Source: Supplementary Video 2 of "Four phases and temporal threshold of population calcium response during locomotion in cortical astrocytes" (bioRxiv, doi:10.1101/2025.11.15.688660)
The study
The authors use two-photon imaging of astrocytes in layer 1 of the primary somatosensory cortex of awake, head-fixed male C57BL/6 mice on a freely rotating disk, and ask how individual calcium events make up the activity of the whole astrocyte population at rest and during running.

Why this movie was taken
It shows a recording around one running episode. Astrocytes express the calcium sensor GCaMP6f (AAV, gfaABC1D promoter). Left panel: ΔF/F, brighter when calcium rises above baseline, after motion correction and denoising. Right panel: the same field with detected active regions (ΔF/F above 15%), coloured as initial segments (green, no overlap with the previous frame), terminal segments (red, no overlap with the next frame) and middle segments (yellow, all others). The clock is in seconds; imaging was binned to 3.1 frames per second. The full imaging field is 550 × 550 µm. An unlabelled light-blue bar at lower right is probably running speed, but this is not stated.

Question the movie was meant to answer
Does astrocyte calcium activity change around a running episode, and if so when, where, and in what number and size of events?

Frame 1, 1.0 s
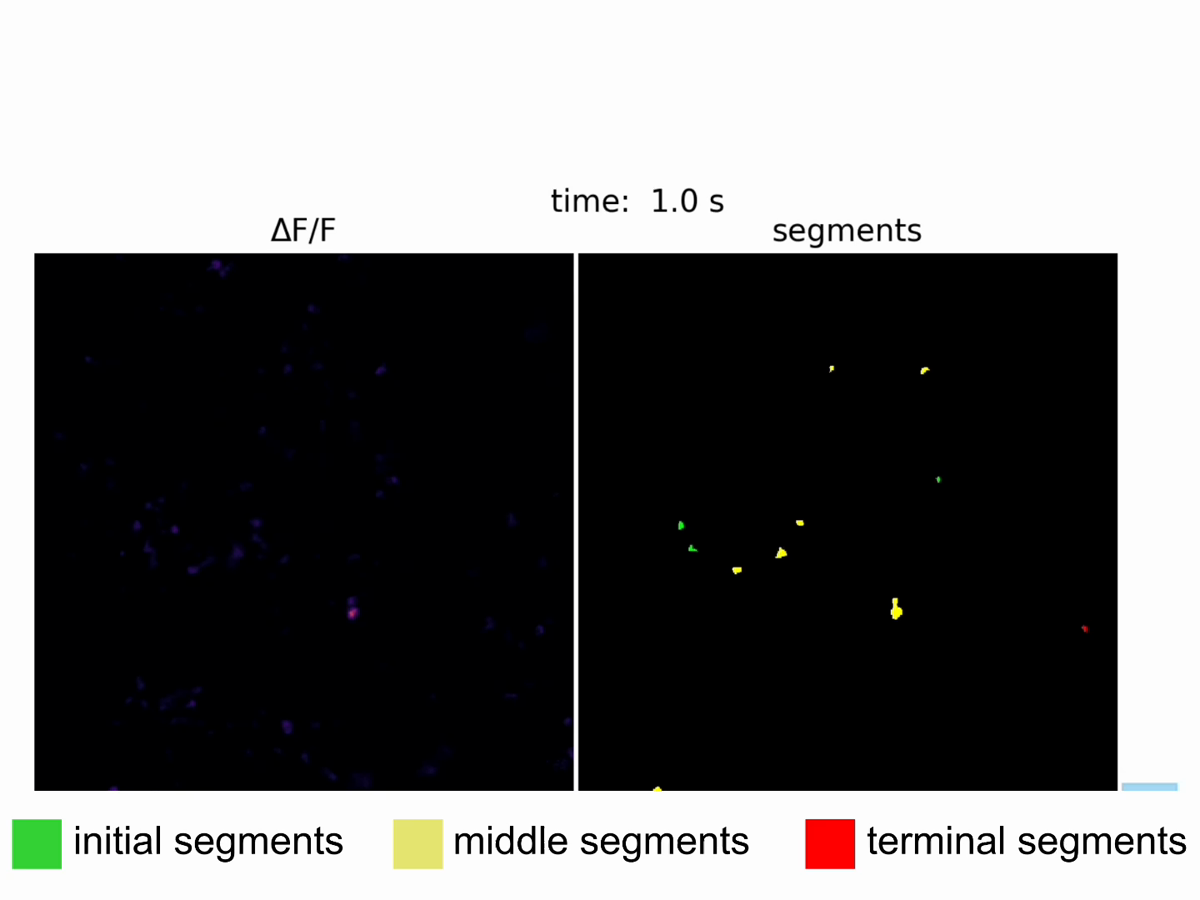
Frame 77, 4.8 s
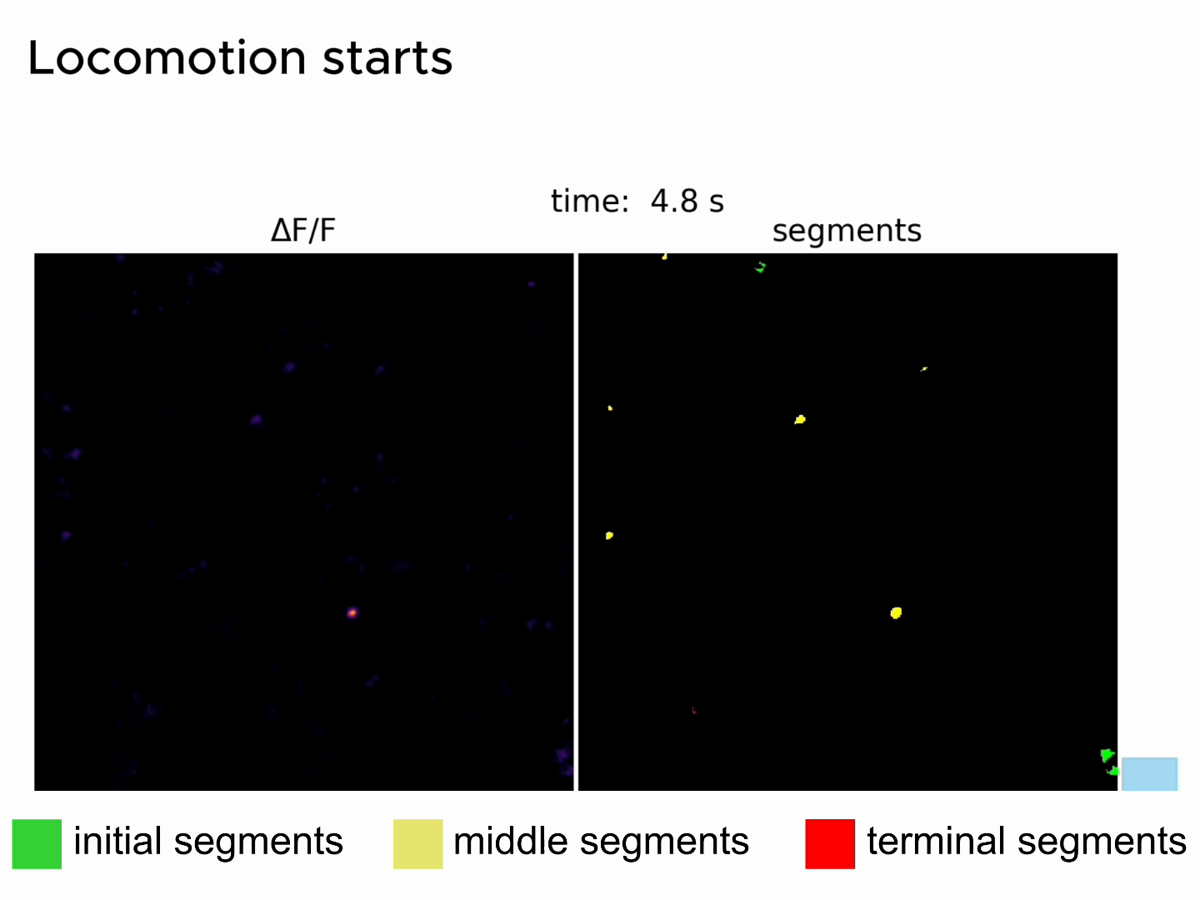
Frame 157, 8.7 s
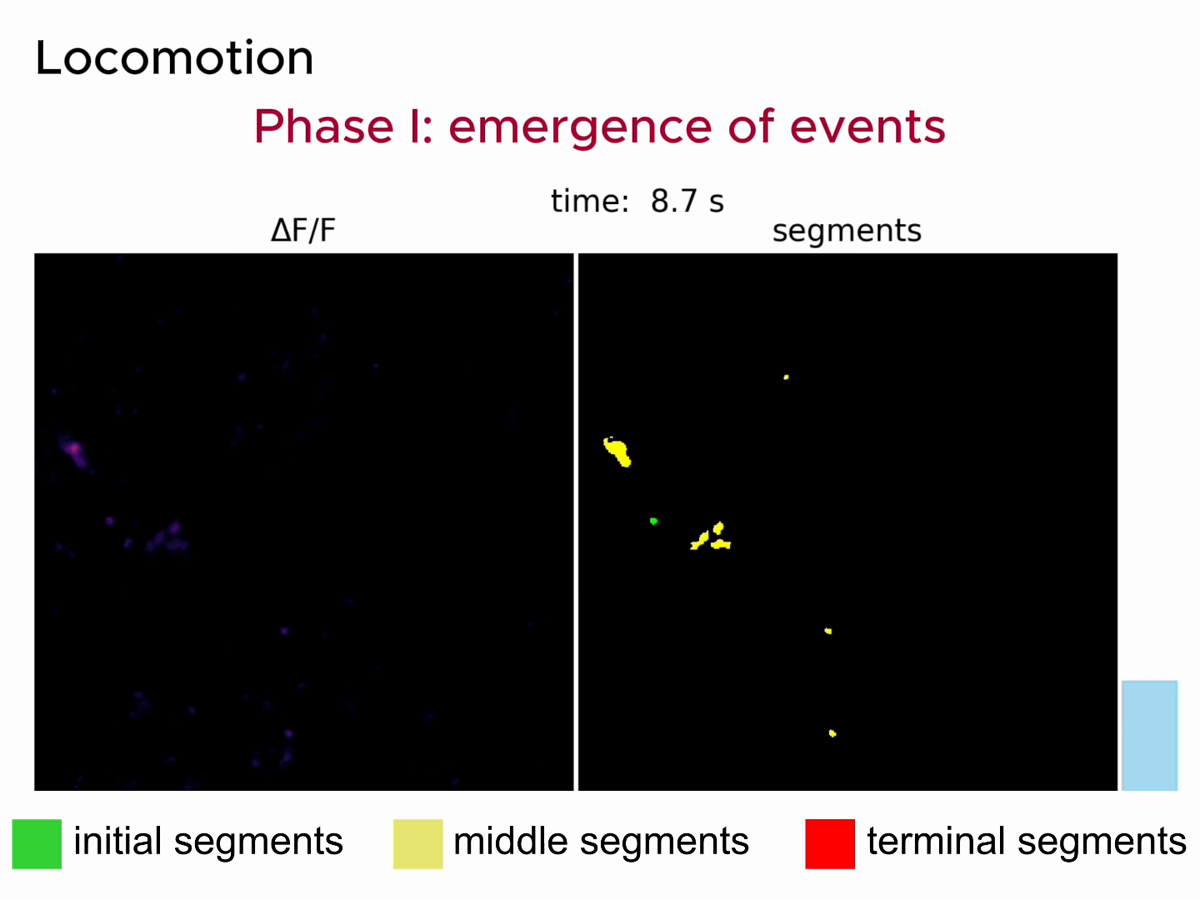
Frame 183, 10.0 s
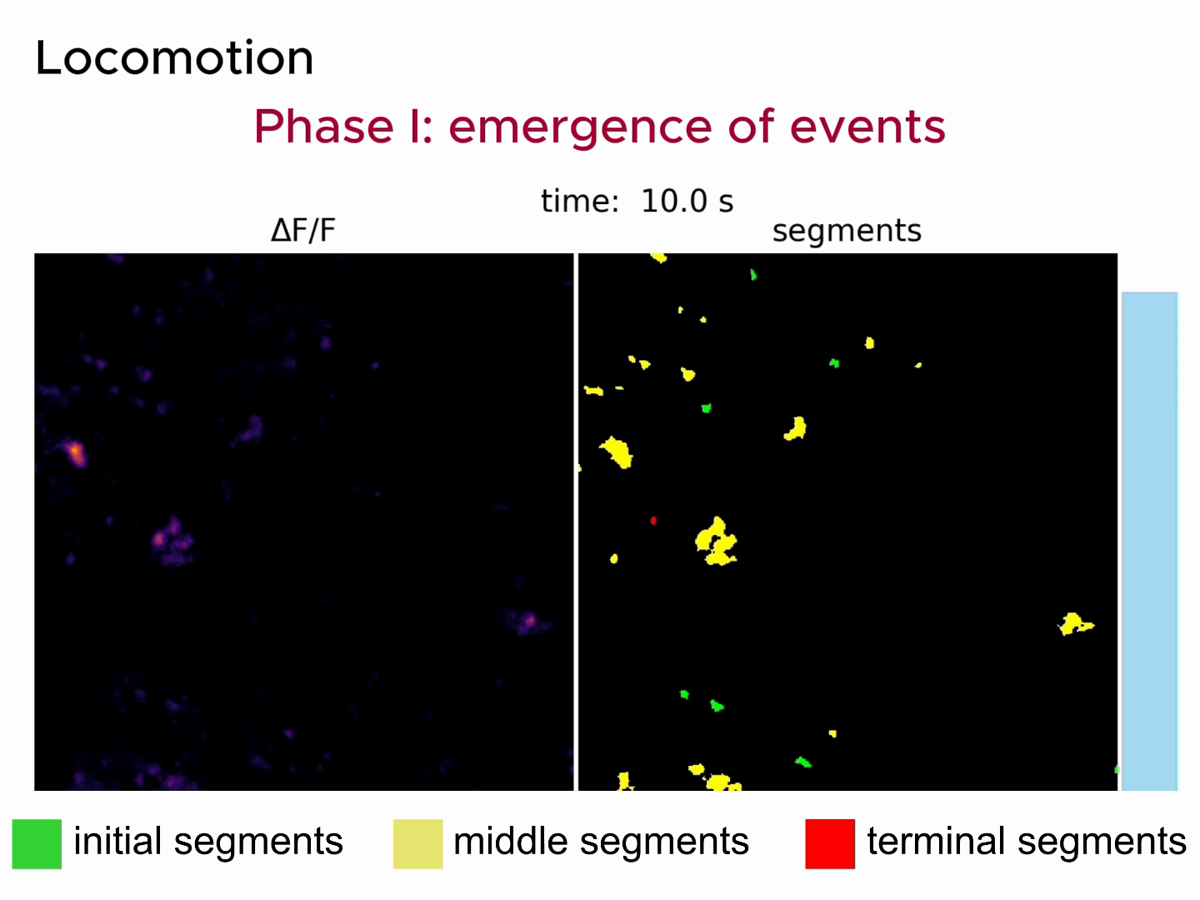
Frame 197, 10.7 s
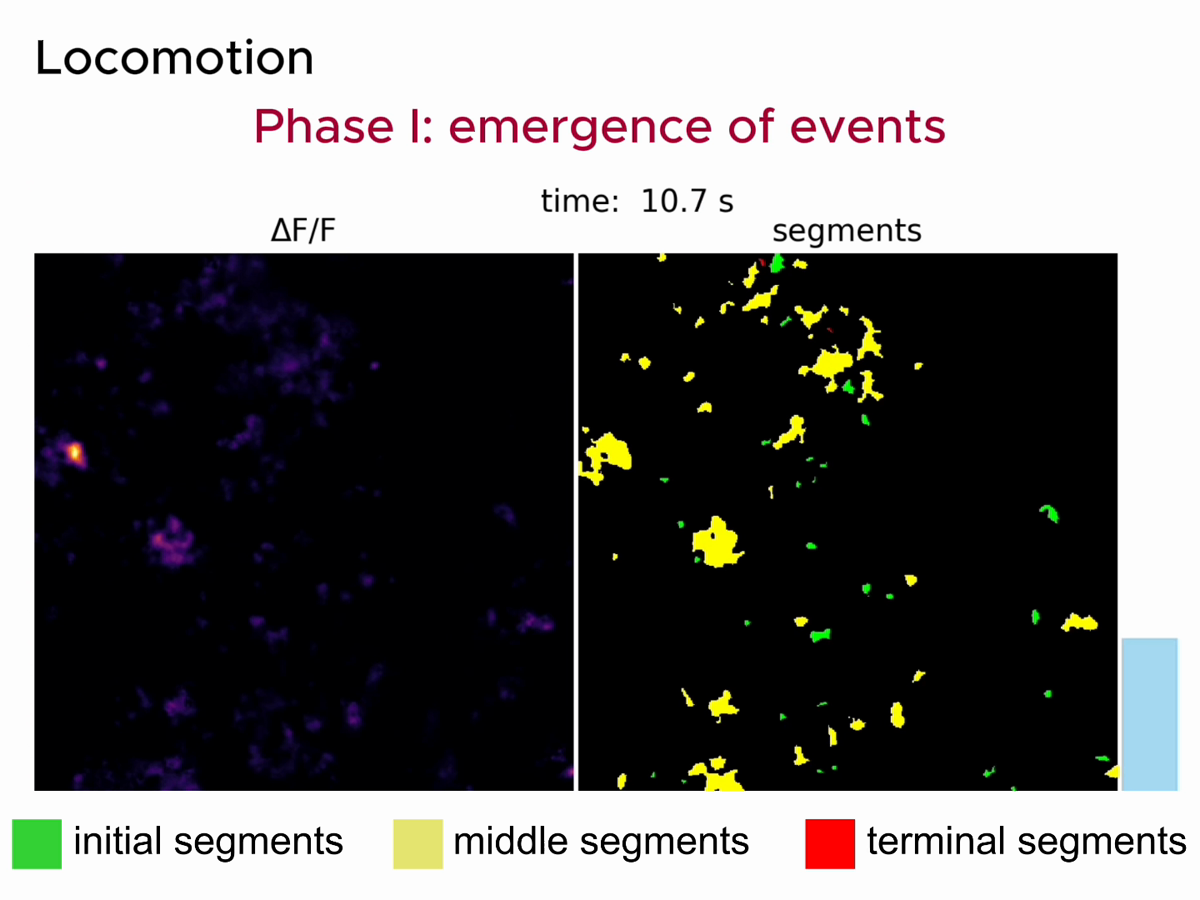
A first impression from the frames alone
Strong running-response cores tend to coincide with sites used before the response. Seen: hot cores keep their positions while calcium climbs around them. The earlier measurement in the summary put thirty previously active places at about the 90th percentile of network brightness at 13.9 s, against about the 50th for random placement. Inference: rest and running may share preferred release sites, such as dense ER or IP3 receptor clusters. Local GCaMP6f level, low F0 and noise could make the same places prominent in both states, and events before the response include some from the early run.

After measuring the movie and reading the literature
Resting calcium spots often lead the running response
In one of two movies, 18 of 20 small spots where mouse brain astrocytes showed calcium signals at rest were brighter than the middle of the response to running, as the authors already report, but the other movie does not show it.

Limits first. The decisive test, matching sites for baseline fluorescence, cannot be run on this movie because it shows only delta-F/F. The overlap also failed to appear in the rising phase of the only other movie (0 of 1).

Astrocytes at rest show small scattered calcium events; running replaces them with a response over most of the field. The first reader noticed that the strongest places in that response tend to have been used before it. The pixels bear this out for this one run. From 93 distinct frames, ranking brightness only within the responding network, 33 sites active before 8.8 s had a median rank of 91 at 13.9 s, against 51 for random placement.

Two corrections are needed. Moving each site only 16-31 um still gives 64, so part of the effect is shared territory. Early-run sites score 95 and strictly stationary sites 84, so part is early running. For rest alone the effect remains: 18 of 20 sites rank above the network median, although only 9 of 20 above the 90th percentile. It also holds for 12 rest sites that fell silent before the response. Rest sites cross threshold about one second before the median pixel, and hot cores hold position as calcium climbs.

Asked the other way, 13 of 21 bright cores had a site active before 8.8 s within about 4 um, against 4.3 expected, but only 8 of 21 had one during strict rest. Sites after the run agree more weakly: rank 77.5, but 1 of 11 above the 90th percentile, and no clear excess at 11.3 s.

The cause is untested. A fixed local readiness to release calcium fits, but so would low baseline or favourable optics, because a ratio threshold defines events. Nothing here points to endoplasmic reticulum or IP3 receptors.

In Supplementary Video 1, 26 resting sites ranked 24-39 as the response rose, no better than chance; a decay-phase excess mostly weakened after baseline matching. Sites from the first running frames ranked 97 early, so the test could detect overlap, but fell to 56 soon after. That field seems to hold few cells at unknown scale.

The source paper already makes the point: in its abstract, in Figure 6, with maps repeating between runs and resting onsets predicting latency, and in its model. In the passages read, baseline fluorescence is not controlled in that comparison. The nearest separate study found matching spontaneous and visually evoked hotspot maps in 15 of 37 astrocytes.

Verdict: a real observation, already reported, with a precedent. Nothing new is left beyond one unreplicated exception.

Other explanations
(1) Optical or indicator gain: low F0, local sensor level, neuropil background or site noise could enlarge delta-F/F and threshold crossings in both states; about 40% as main cause. For: a fixed 15% threshold on a ratio; pixels away from detected events still show rho 0.36; late sites at new positions also score 76.7, as a broad gain map would give (so would a broad biological map). Against: Video 1 sites are not low-F0 (about the 70-77th percentile), but Video 1 lacks the effect, so this says little about Video 2. (2) Shared cell territory: explains about a third of the excess for all sites and 40% for strict rest, not the rest. (3) Early-run or continuing events: inflate the headline (94.7 against 83.7; 13 against 8 of 21 cores) without creating it. (4) Residual motion: registered on a red channel; separate still periods agree in direction; under 5%. (5) Display saturation: rejected, effect present at 11.3 s before saturation. Denoising may smooth maps but does not link separate windows by itself (inference).

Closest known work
Source preprint 10.1101/2025.11.15.688660 (opened): same result, same preparation, more sessions; nothing in the confirmed observation is new. PMC4632942 (opened in passages), nearest separate paper: awake mouse visual cortex; spontaneous and visually evoked hotspot maps were significantly correlated in 15 of 37 astrocytes (so not in 22), and spontaneous hotspots persisted in tetrodotoxin in 14 of 19 cells. Same: rest and evoked maps share sites. Different: visual stimulus, single cells, no running superevent or latency. PMC10278990 (passages): layer 1 S1 astrocytes at rest and running, response starting in processes; no site-matching in the passages read. PMC7068654 (passages): resting calcium sets transient size, including locomotion-induced (higher resting level, smaller amplitude); a possible cause and confound, not hotspot overlap.

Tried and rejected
Clock-change detection first used the wrong image region and gave one group; corrected in a check. The first Video 1 null included undefined border pixels, giving no intervals and p values too small; only its F0 percentiles of sites are kept, and a check replaces the rest. Literature searches gave no closer paper than PMC4632942. F0 matching in Video 2 was not possible.

